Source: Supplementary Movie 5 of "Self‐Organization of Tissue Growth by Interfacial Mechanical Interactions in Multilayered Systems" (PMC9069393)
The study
The authors grow freely expanding cell sheets from single colonies on a substrate, and also culture embryonic chicken skin, to study how mechanical interactions between layers and the motion of cells within a layer relate to tissue shape.

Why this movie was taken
It is part of the tests in which drugs against regulators of the cytoskeleton are added to growing sheets of MDCK cells (a dog kidney epithelial line). Three panels, left to right: Control (vehicle); NSC (NSC23766, a Rac1 inhibitor, 20 µM); Y276 (Y27632, a ROCK inhibitor, 20 µM). The grey image appears to be phase contrast, as in the matching figure; no fluorescent marker is mentioned. Red arrows are local velocity vectors computed by particle image velocimetry (PIV); the methods say the mean velocity is subtracted to remove drift. The printed clock, read as hours:minutes:seconds, runs from 00:00:00 to 07:20:00; the methods give one image every 10 min. Scale bar 20 µm.

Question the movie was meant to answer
Does either inhibitor change how cells move within the MDCK sheet compared with control, and if so how?

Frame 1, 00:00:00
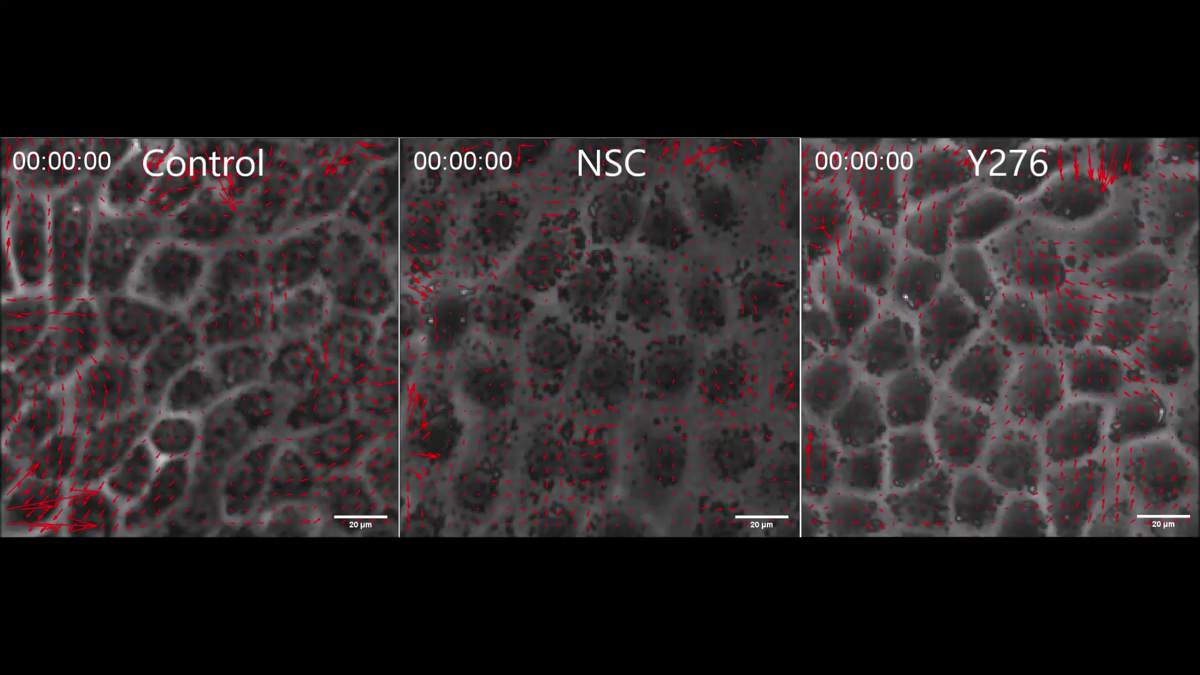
These are three living MDCK epithelial sheets, in which each cell is tied to its neighbours by cadherin junctions linked to actin. In such sheets, Rac1 normally promotes branched actin and lamellipodia, including "cryptic" ones that reach under neighbouring cells and give each cell traction. ROCK activates myosin II, which tenses junctions and the cortex and helps cells retract their rear. Because junctions transmit force, one cell's pull can steer the next, so motion can become collective. Blocking Rac1 or ROCK asks whether protrusion or contractility sets the speed and coordination of that motion.

At the start all three sheets are continuous, with no gaps. Control cells vary in size and shape and have sharp, bright borders. Rac1-inhibited cells have faint borders and granule-rich centres set in paler cytoplasm, perhaps because they are flatter. ROCK-inhibited cells keep distinct dark bodies separated by broad pale zones, so the sheet remains cohesive.

Control cells already move in local streams, strongest in one corner. Most Rac1-inhibited cells show little relative displacement, whereas in the ROCK-inhibited close-up the vectors turn smoothly across several neighbours, suggesting coordinated movement. This is a single interval, with drift subtracted and time since drug addition not given, so these differences cannot yet be assigned to the drugs.

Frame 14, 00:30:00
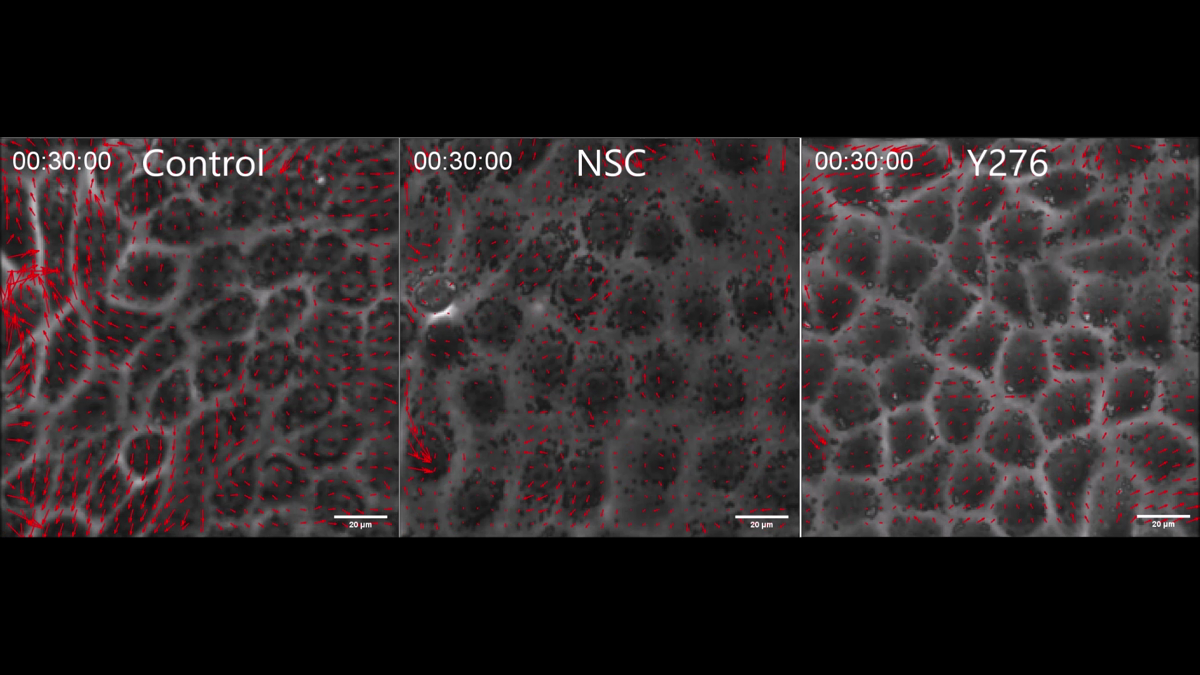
The control sheet is being drawn out along the long axis of the long, narrow pair. Those cells and their neighbours move one way along that axis by 20 minutes, and cells just below them, which first moved sideways and away, turn nearly around to follow. Cells farther down keep moving the opposite way throughout, so the two groups separate without a gap. The large polygonal cell beside them moves less and keeps its neighbours. Probably, shifting traction and junctional pull re-steer whole groups; neither force is measured here. The whole field also slides sideways at roughly 15 µm/h, which the vectors omit and which could be sheet migration or stage drift. The crossing vectors at the field edge are unreliable.

Most Rac1-inhibited cells still barely move relative to each other. At one side, a large cell rimmed with bright beads separates into two bodies by 20 minutes, and at 30 a bright cleft lies between a beaded cell and a smooth dark one. This fits a recent division, although no furrow was caught.

The ROCK-inhibited sheet remains cohesive, but its earlier smooth turn has faded to small interior vectors with a stream in one corner, so that coordination was brief.

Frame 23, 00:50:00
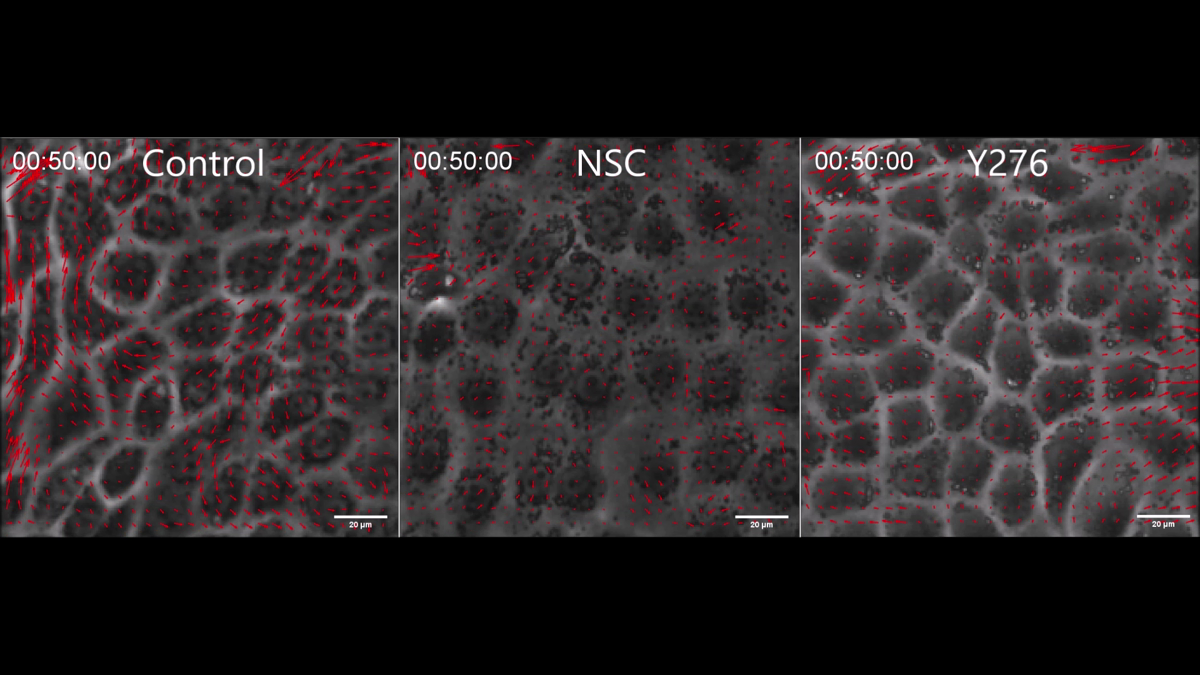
The control sheet keeps the same stream going for another 20 minutes, so its collective motion now outlasts a single interval. The long cells still slide along their long axis, fastest at 40 minutes and more slowly now, and cells below feed in sideways before turning to join them. The large polygonal cell shifts slightly toward the stream and its angular outline becomes rounder, yet it stays enclosed by neighbours. Changing tension at its junctions could do this, though tension is not measured.

The two bodies beside the bright cleft in the Rac1-inhibited sheet both persist. The beaded one loses its rounded refractile look and becomes a dark, flat oval with two bright spots, while the smooth one keeps its border. Two flattening cells facing each other favour daughters of a division over death or extrusion, although cleavage was not resolved. Their neighbours leave no gap and still barely move, and the fast patch below has faded.

ROCK-inhibited cells remain joined but change shape: a central cell tapers to a point, and another curves around the large pale cell. Aligned motion now spans several cells on the side near that pale cell, so coordination there comes and goes rather than being lost.

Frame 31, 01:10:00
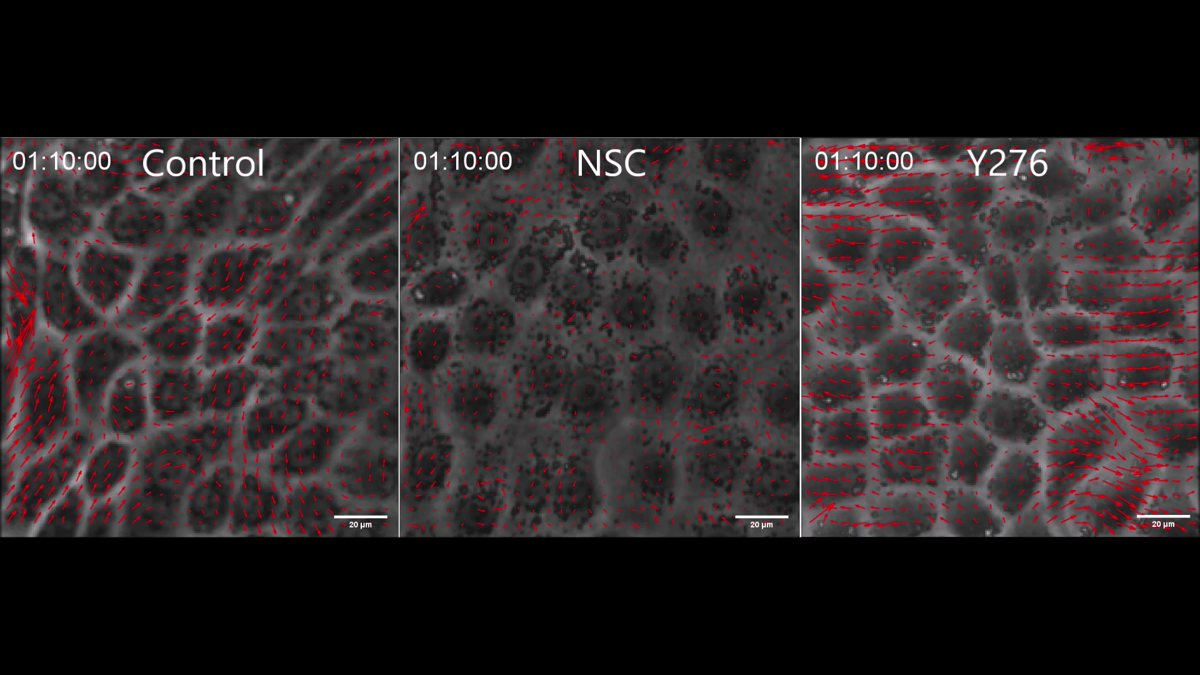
The ROCK-inhibited sheet starts to stretch sideways as a whole. At 60 minutes cells beside the large pale cell move outward, and by 70 near-parallel motion spans many cells on that side while cells on the opposite side move the other way. The central cells between them move little, so the tissue lengthens along that axis at roughly 30% per hour without a gap, and the tapered cell has become more compact. Lower myosin tension may let cells yield to a neighbour's pull, passing motion further. Uniform drift cannot create this separation, although the pulling force is not seen.

In the control, the long cells leave the field as the whole sheet slides sideways, and shorter cells take their place. A group below still moves fast, and cells beyond the polygonal one shift toward it. That cell tapers to a point without losing contact, consistent with unequal junctional pull.

Rac1-inhibited cells remain nearly static. The two cells beside the former bright cleft are now dark, smooth ovals with a thin pale border between them, as expected for daughters respreading.

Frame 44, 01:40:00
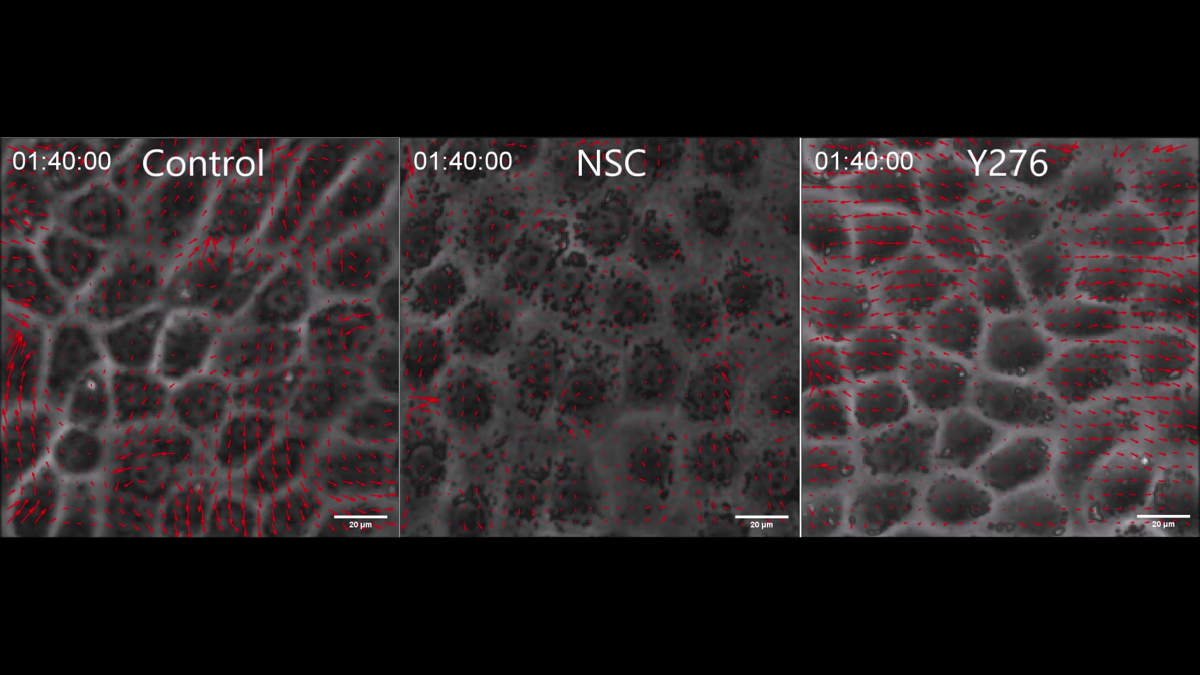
The control sheet keeps re-routing its motion. The fast group at the sheet's side fades, and at 90 minutes a new stream builds among the lower cells, running across several of them and persisting now. In the upper sheet, the tapered cell drifts sideways with its neighbours, while cells a few diameters away briefly move apart from it before turning. The cells between them broaden, as expected if linked cells are stretched when neighbours pull differently. One formerly oval lower cell has rounded up steadily; it may be preparing to divide or simply be compacted.

The ROCK-inhibited sheet keeps stretching sideways. Its fast patch beside the large pale cell fades within 10 minutes, but cells on the two sides continue to move apart, still at close to 30% per hour, so this coordinated extension has lasted at least half an hour. The central cells move less and begin to lengthen along the same axis, which suggests that reduced contractility leaves them able to deform with the pull.

Rac1-inhibited cells hold their positions, with only fleeting fast vectors near the two compact cells. This fits weak protrusion, though traction is unmeasured.

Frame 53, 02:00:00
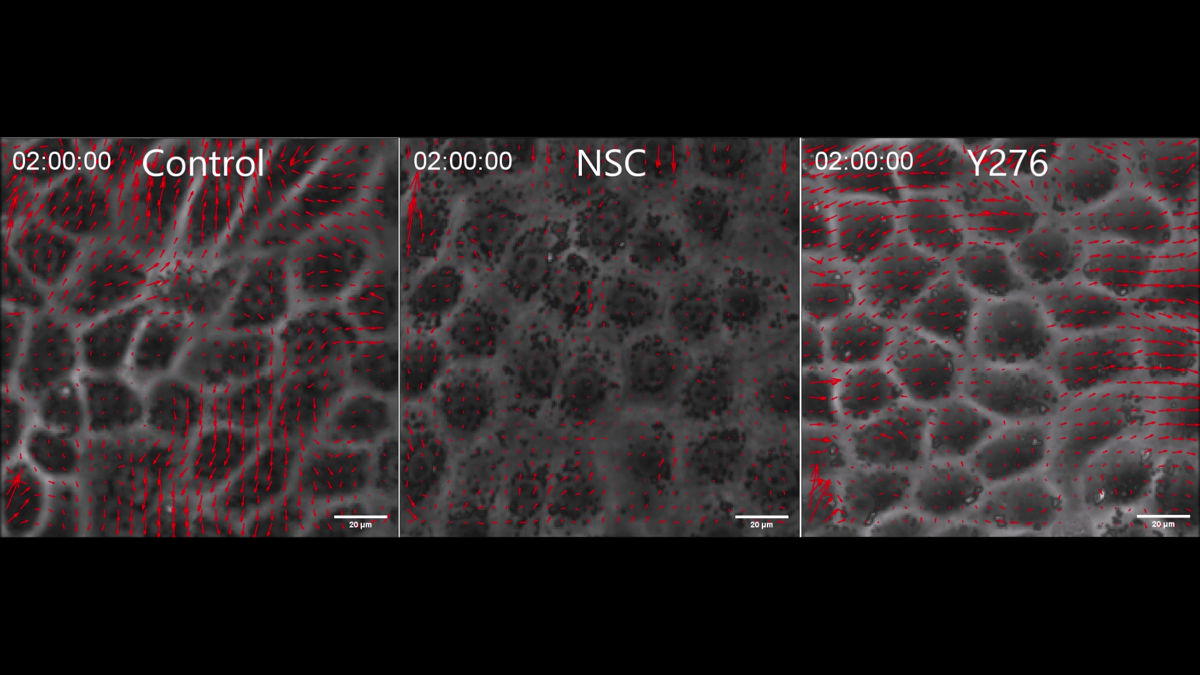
The control sheet is now being pulled two ways. The lower stream has lasted since 90 minutes and spread into cells above it, while by 120 minutes the upper cells move strongly the other way. Between them, a granular, pale cell looks broader and its borders fainter, as if thinned by neighbours moving apart, while a bright-edged cell beside it narrows into a slanted shape. No gap opens, so junctions probably carry this mismatch as stretch and shear. Mean subtraction could exaggerate the opposition, but the shape changes support relative motion. The rounded lower cell is oval again and undivided, so transient compaction now fits better than my suggestion that it was preparing to divide.

The ROCK-inhibited sheet dips slightly in speed at 110 minutes, but its two sides keep moving apart, so the sideways stretch has now run for about an hour. More cells lengthen along that axis and fewer fit in the field, as expected when a sheet is drawn out without cells separating.

Rac1-inhibited cells again keep their positions and neighbours; fast vectors are mostly at the field edge, where PIV is unreliable.

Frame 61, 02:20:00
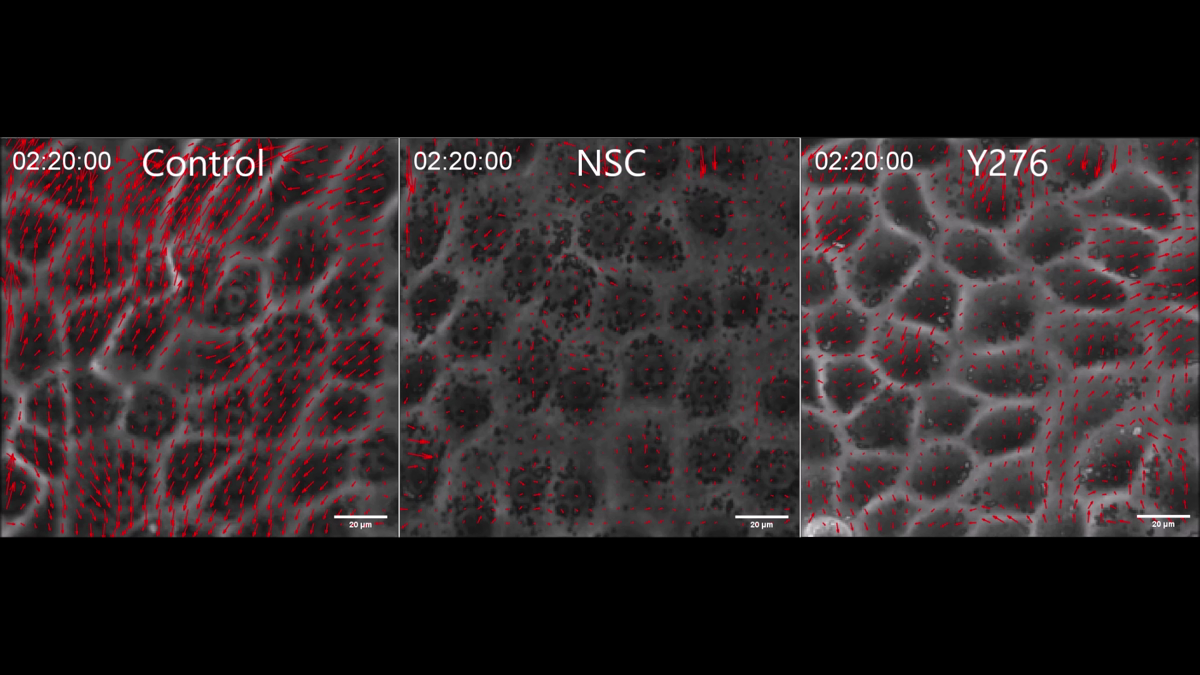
The control sheet's mismatch has grown into a large-scale shear, with cells on one side streaming one way and those on the other streaming nearly opposite. The lower stream has turned diagonal and recruited cells across that side, leaving a cell with ring-like contents in the slow zone. It becomes rounder as vectors curl around it, a local swirl consistent with junctions coupling opposed streams. Subtracting a uniform mean cannot create that velocity gradient, though it sets where motion appears to stop. I must qualify my thinning reading: a refractile spot and bright ridge appear at the granular pale cell by 130 minutes, and the ridge persists, so local crowding or blebbing now seems as likely.

The ROCK-inhibited sheet's sideways stretch is ending: its outward motion weakens and what remains bends diagonally. After more than an hour of extension, many cells are elongated along the stretched axis, so they have taken up much of the strain as shape. Their borders look crisper, though a focus change could contribute.

Rac1-inhibited cells keep their arrangement and still show only small interior vectors, so weak relative movement has now lasted over two hours.

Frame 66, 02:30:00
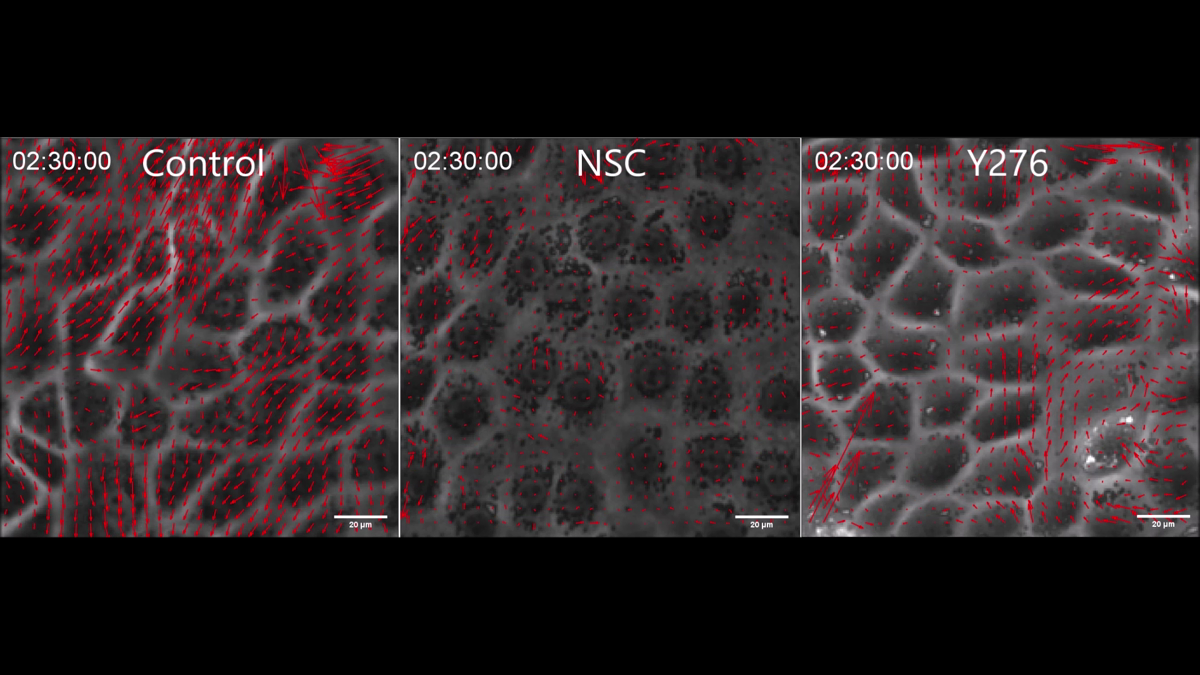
One ROCK-inhibited cell next to the large pale cell is condensing: its smooth, wide body has become smaller and granular, with refractile clusters at its rim. Neighbours on its far side now move toward it, while cells on the pale side keep streaming past, so the inward motion is one-sided. This may be early death or extrusion, although mitotic rounding or blebbing remains possible; cells elsewhere keep their contacts. In other epithelia, ROCK-driven contraction helps expel dying cells, so whether this one leaves will be informative. The long crossing vectors in the lower corner, where a bright round body has faded, are probably mismatches.

The control shear persists, with upper cells moving diagonally away from lower ones. Cells along the boundary are drawn into slanted shapes, and the pale cell between the streams is broad again with clearer edges, which favours stretch. The ring-containing cell becomes more angular beside a small, bright-bordered profile.

Rac1-inhibited cells keep their positions, with only weak motion across a few neighbours.

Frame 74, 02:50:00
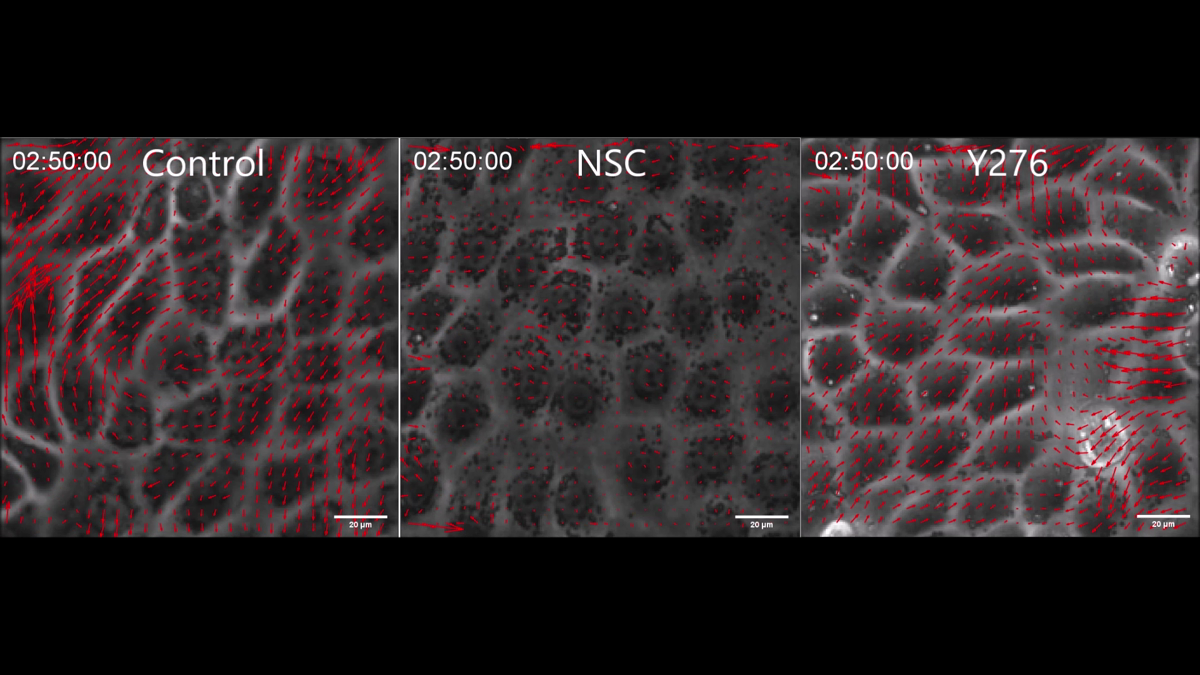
The ROCK-inhibited cell that was condensing has rounded into a compact, refractile ball by 160 minutes and is slightly oval at 170. It remains in the sheet, with no daughters or gap visible. Rounding favours mitosis or early extrusion over simple blebbing, but does not separate them. The cells beyond it and beyond the large pale cell now stream inward faster and in parallel, bringing new dark bodies and another refractile rounded cell into view. The interior cells move in a different direction, so the flow converges on the pale cell and the earlier sideways stretch has reversed. The slab-like cells lie along the inward stream, so that push did not flatten them. They kept the shape gained while the sheet was drawn out, and cells pressing from above probably add to it. The width of the stream suggests it is more than closure around one shrinking cell.

The control's opposed shear weakens as the lower stream fades and fast motion shifts to one side. Cells there become long and curved along the flow, bending around the slower pale cell, which rounds.

Rac1-inhibited cells keep their arrangement, with only weak interior motion.

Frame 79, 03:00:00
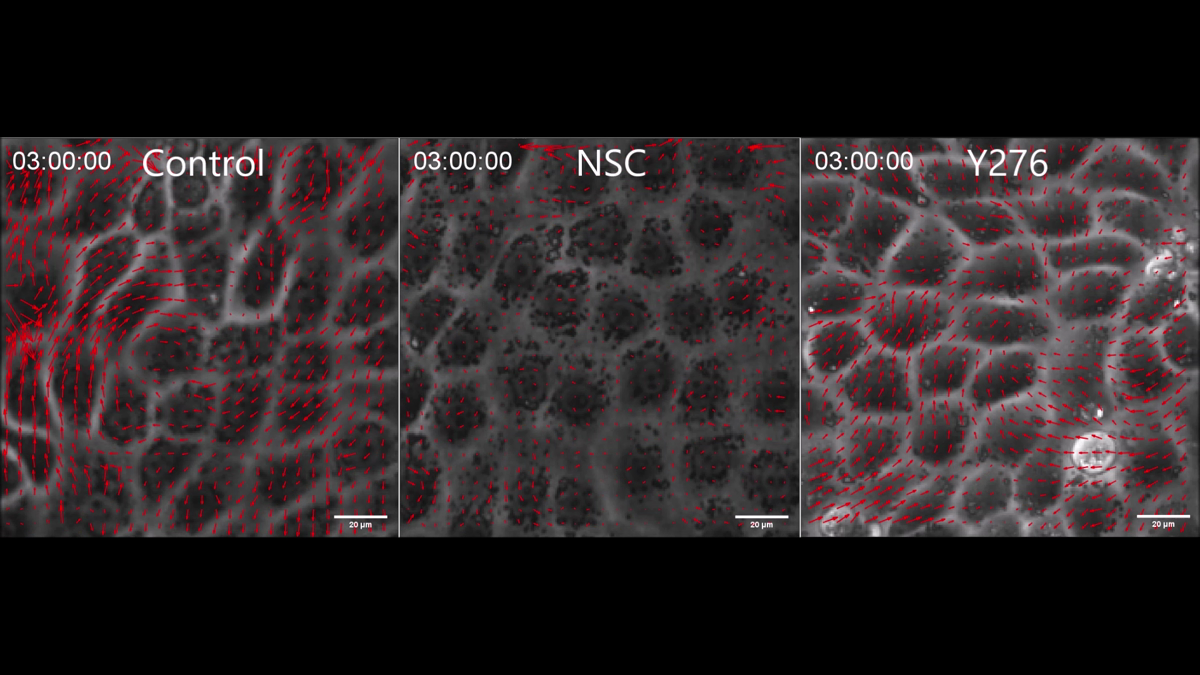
The ROCK-inhibited sheet is now passing the inward push through the large pale cell rather than stopping at it. The incoming stream has slowed, but weaker parallel motion crosses the pale cell and reaches the neighbours beyond, while the pale cell narrows and darkens as a dark-bodied cell presses in beside it. This fits lateral compression relayed through intact junctions, and a separate stream from the opposite lower side still opposes it. The refractile cell is now a smaller, smooth sphere, with bright fragments just above it. Smoothness leans toward mitotic rounding, but the fragments keep blebbing, death or extrusion possible; no daughters or gap are visible.

In the control, fast flow along one side now bends over the slower pale cell, while cells on the far side move the opposite way. The shear has therefore partly curled into a multicellular swirl, with compact, better-outlined cells near its slow centre.

Rac1-inhibited cells again keep their arrangement, with only small interior vectors.

